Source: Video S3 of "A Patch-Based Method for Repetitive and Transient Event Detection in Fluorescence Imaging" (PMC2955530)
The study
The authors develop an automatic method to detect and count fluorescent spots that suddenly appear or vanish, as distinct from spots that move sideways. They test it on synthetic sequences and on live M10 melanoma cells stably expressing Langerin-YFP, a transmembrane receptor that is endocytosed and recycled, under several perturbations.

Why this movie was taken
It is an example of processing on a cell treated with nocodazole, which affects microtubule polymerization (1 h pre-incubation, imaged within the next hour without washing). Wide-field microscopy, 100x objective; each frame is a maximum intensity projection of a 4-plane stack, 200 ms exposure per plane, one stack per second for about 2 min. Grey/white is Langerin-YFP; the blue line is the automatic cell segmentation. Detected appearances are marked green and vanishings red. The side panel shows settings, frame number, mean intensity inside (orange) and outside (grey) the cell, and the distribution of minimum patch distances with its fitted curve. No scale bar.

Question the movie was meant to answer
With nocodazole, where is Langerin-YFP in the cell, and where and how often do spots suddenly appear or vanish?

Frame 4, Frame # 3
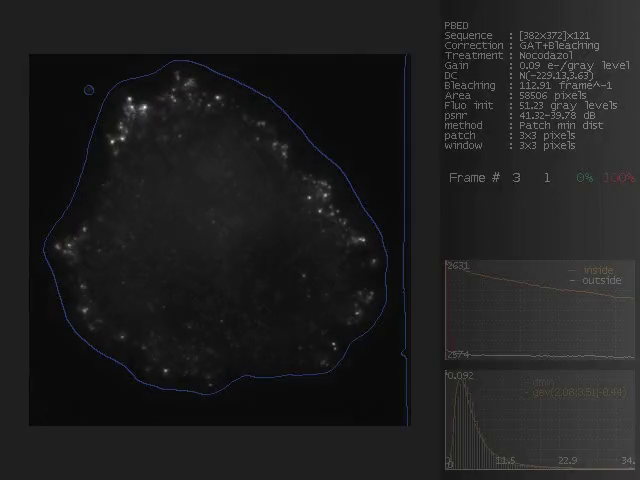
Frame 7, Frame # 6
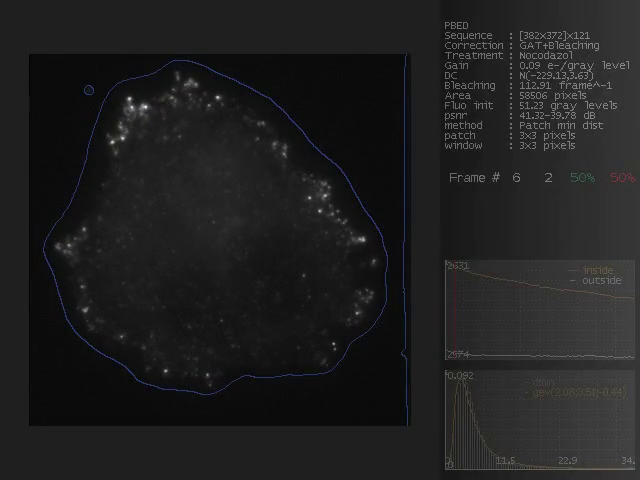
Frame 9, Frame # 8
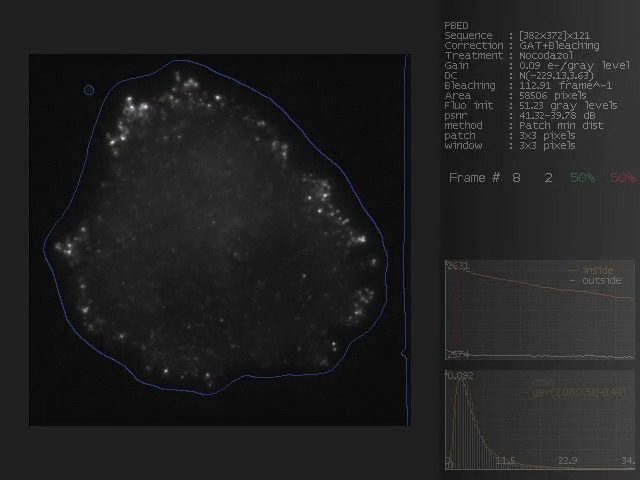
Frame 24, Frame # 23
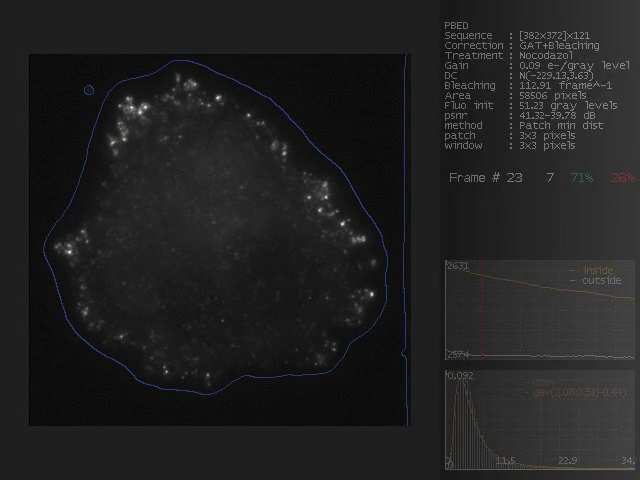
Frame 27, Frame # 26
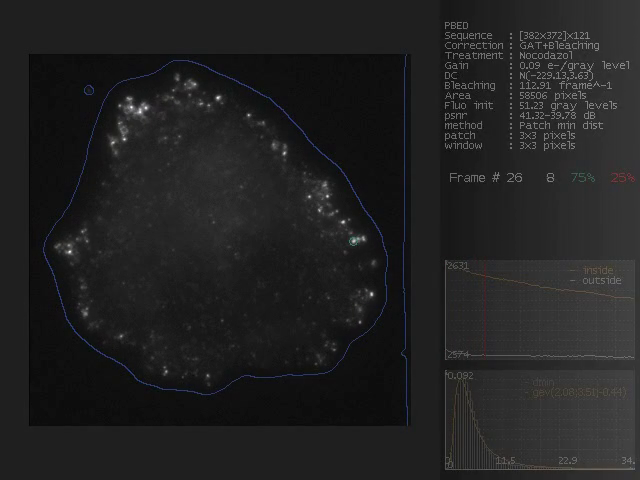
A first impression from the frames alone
Arrivals outnumber losses 28 to 6, and half of the counted losses are not clean disappearances. The running counter ends at 34 events, 82% of them appearances, while the plotted cell mean only falls. Per the notes, the clock-1 vanishing is one compartment resolving into two with nearly unchanged summed signal. The clock-49 one is a carrier leaving its position sideways. The clock-62 one loses only about a third of its signal. That leaves about three plausible losses against 28 gains. Inference: receptor may enter endosomes in visible packets and leave through small or gradual carriers, or the detector may favour gains. The untreated and cytochalasin D movies also show an excess of appearances, so nocodazole is not needed to explain it.

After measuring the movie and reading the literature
Receptor spots appear abruptly more than they vanish
In one drug-treated cell, bright receptor spots switched on within a second more often than they switched off (28 marked gains, 6 marked losses), an excess also seen by an independent count and no longer seen when moments 12 to 24 seconds apart were compared, which suggests, but does not prove, that most loss is slow.

Three tests this claim needs were not available: the authors' program on reversed raw data, birth-to-loss tracks of unselected spots, and a control for movement in the lag comparison. The mechanism is therefore untested.

The first reader's count is right. The movie carries 28 appearance marks and 6 vanishing marks. Looked at one by one, three of the six losses are drops in place, one is a body splitting in two, one is a carrier moving away, and one is a bright spot that loses about a quarter of its core signal. Just after that last one, a spot nearby is counted as a gain, perhaps the same material. Among the gains, signal in a wider disc rises in 27 of 28, but five look like merging or concentration of receptor already there.

Is the imbalance made by the detector? The published test compares patches in both directions. My own step rule, applied identically to the forward and reversed movie, finds 97 gains and 44 losses above 8 grey levels, and 21 against 5 above 20. Synthetic gains and losses were recovered about equally, with losses favoured at the larger size. A detector bias is therefore not needed, but part of the 28/6 may still come from it: clean losses at frames 23, 48, 54 and 115 were left unmarked, and away from the marks the strongest steps are only 4 against 2.

Comparing frames further apart removes the imbalance in this cell: 21/5 at one second, 42/20 at six, 45/36 at twelve, 54/44 at twenty-four. Marked gains jump, then sink over tens of seconds. Fast on, slow off is the simplest account, about 65% likely. Weaknesses are that the traces were chosen for their rise, and that moving spots can push long-lag counts towards equality. Carrier fusion, condensation of a patch and one-way movement into focus would look alike, so entry into endosomes is not shown.

The printed excess occurs in five of five other movies, significantly in four. My detector supports it in two of three tested, and only at some thresholds: S1 is not significant, and S2 shows none at low threshold and a loss excess at 24 s. Nocodazole is not needed.

The excess itself is not new. Figure 8b plots it across conditions without comment, and Figure 1D describes progressive disappearance. PMC5525284 models sudden-on, gradual-off Langerin fusion in M10 cells. What remains is a forward/reverse and lag count in one cell, and a warning that the vanishing count here is half impure and not a mass balance.

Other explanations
Rivals can act together, so figures do not sum to one.
1. Authors' detector favours gains (15% as main cause). For: it leaves visible losses unmarked at frames 23, 48, 54, 115, and the printed ratio (4.7:1) exceeds my detector's at >8 (2.2:1). Against: the published test is bidirectional; my rule, applied equally to the reversed movie, still finds the excess; injected mirror-image gains/losses were recovered 15/13 of 40 at amplitude 20 and 29/36 of 40 at amplitude 40. Decisive reversed run not possible.
2. Focus or depth movement (25% as a contributor, 10% as the main cause). For: a faint cloud precedes many spots, and one compact spot turns into a cloud at frame 48. Against: reversible focus jitter is symmetric in time; one-way delivery is not excluded.
3. Long-lag balance produced by movement and crowding (25%). For: spots move in crowded clusters. Not tested. It would remove the slow-loss inference but not the 1 s excess.
4. Bleaching makes the slow decay (10%). Against: time constant about 113 frames on the panel, under 1% per step; mean trend divided out. Residual effect not measured.
5. Nocodazole cause (under 10%). Against: excess in untreated and cytochalasin D counters.
6. Sideways movement scored as events: seen for frame 50, possible for 63/64; too few to explain 28/6.

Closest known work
Nearest: PMC2955530 (source, opened), which plots the same excess in many cells and describes one sudden-on, progressive-off spot. Next: PMC5525284 (opened in passages), Langerin in M10 cells by TIRF, where a spot 'suddenly appears' at fusion and then diffuses gradually, with more slow-release events than for transferrin receptor; same shape in time, but plasma-membrane fusion, no count of gains against losses in the passages read. PMC9359993 (opened in passages): vesicles gain or lose cargo intensity while docked on sorting endosomes; related idea, no such count. PMC7194439, PMC3791395, PMC11498936: search results only, not opened. Left as new: only the time-reversal and lag counts for this cell, and the event-by-event check of the six losses.

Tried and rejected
First colour threshold missed the green marks, fixed in a check. First step-detector run gave no output. Core-versus-disc photometry to separate condensation from arrival: 5 of 28 look like redistribution, crowding makes many others ambiguous; packing alone as the account of all gains is not supported. Nocodazole-specific cause rejected from the other counters. S5 and S6 used only through their counters. Display gain varied between frames (0.83-1.27 in the main movie sampled, 0.6-1.25 in S2) and was divided out; one display jump lies at frames 27-28. Codec effects on my detector not tested; the authors' 28/6 comes from their own data, not this video file.

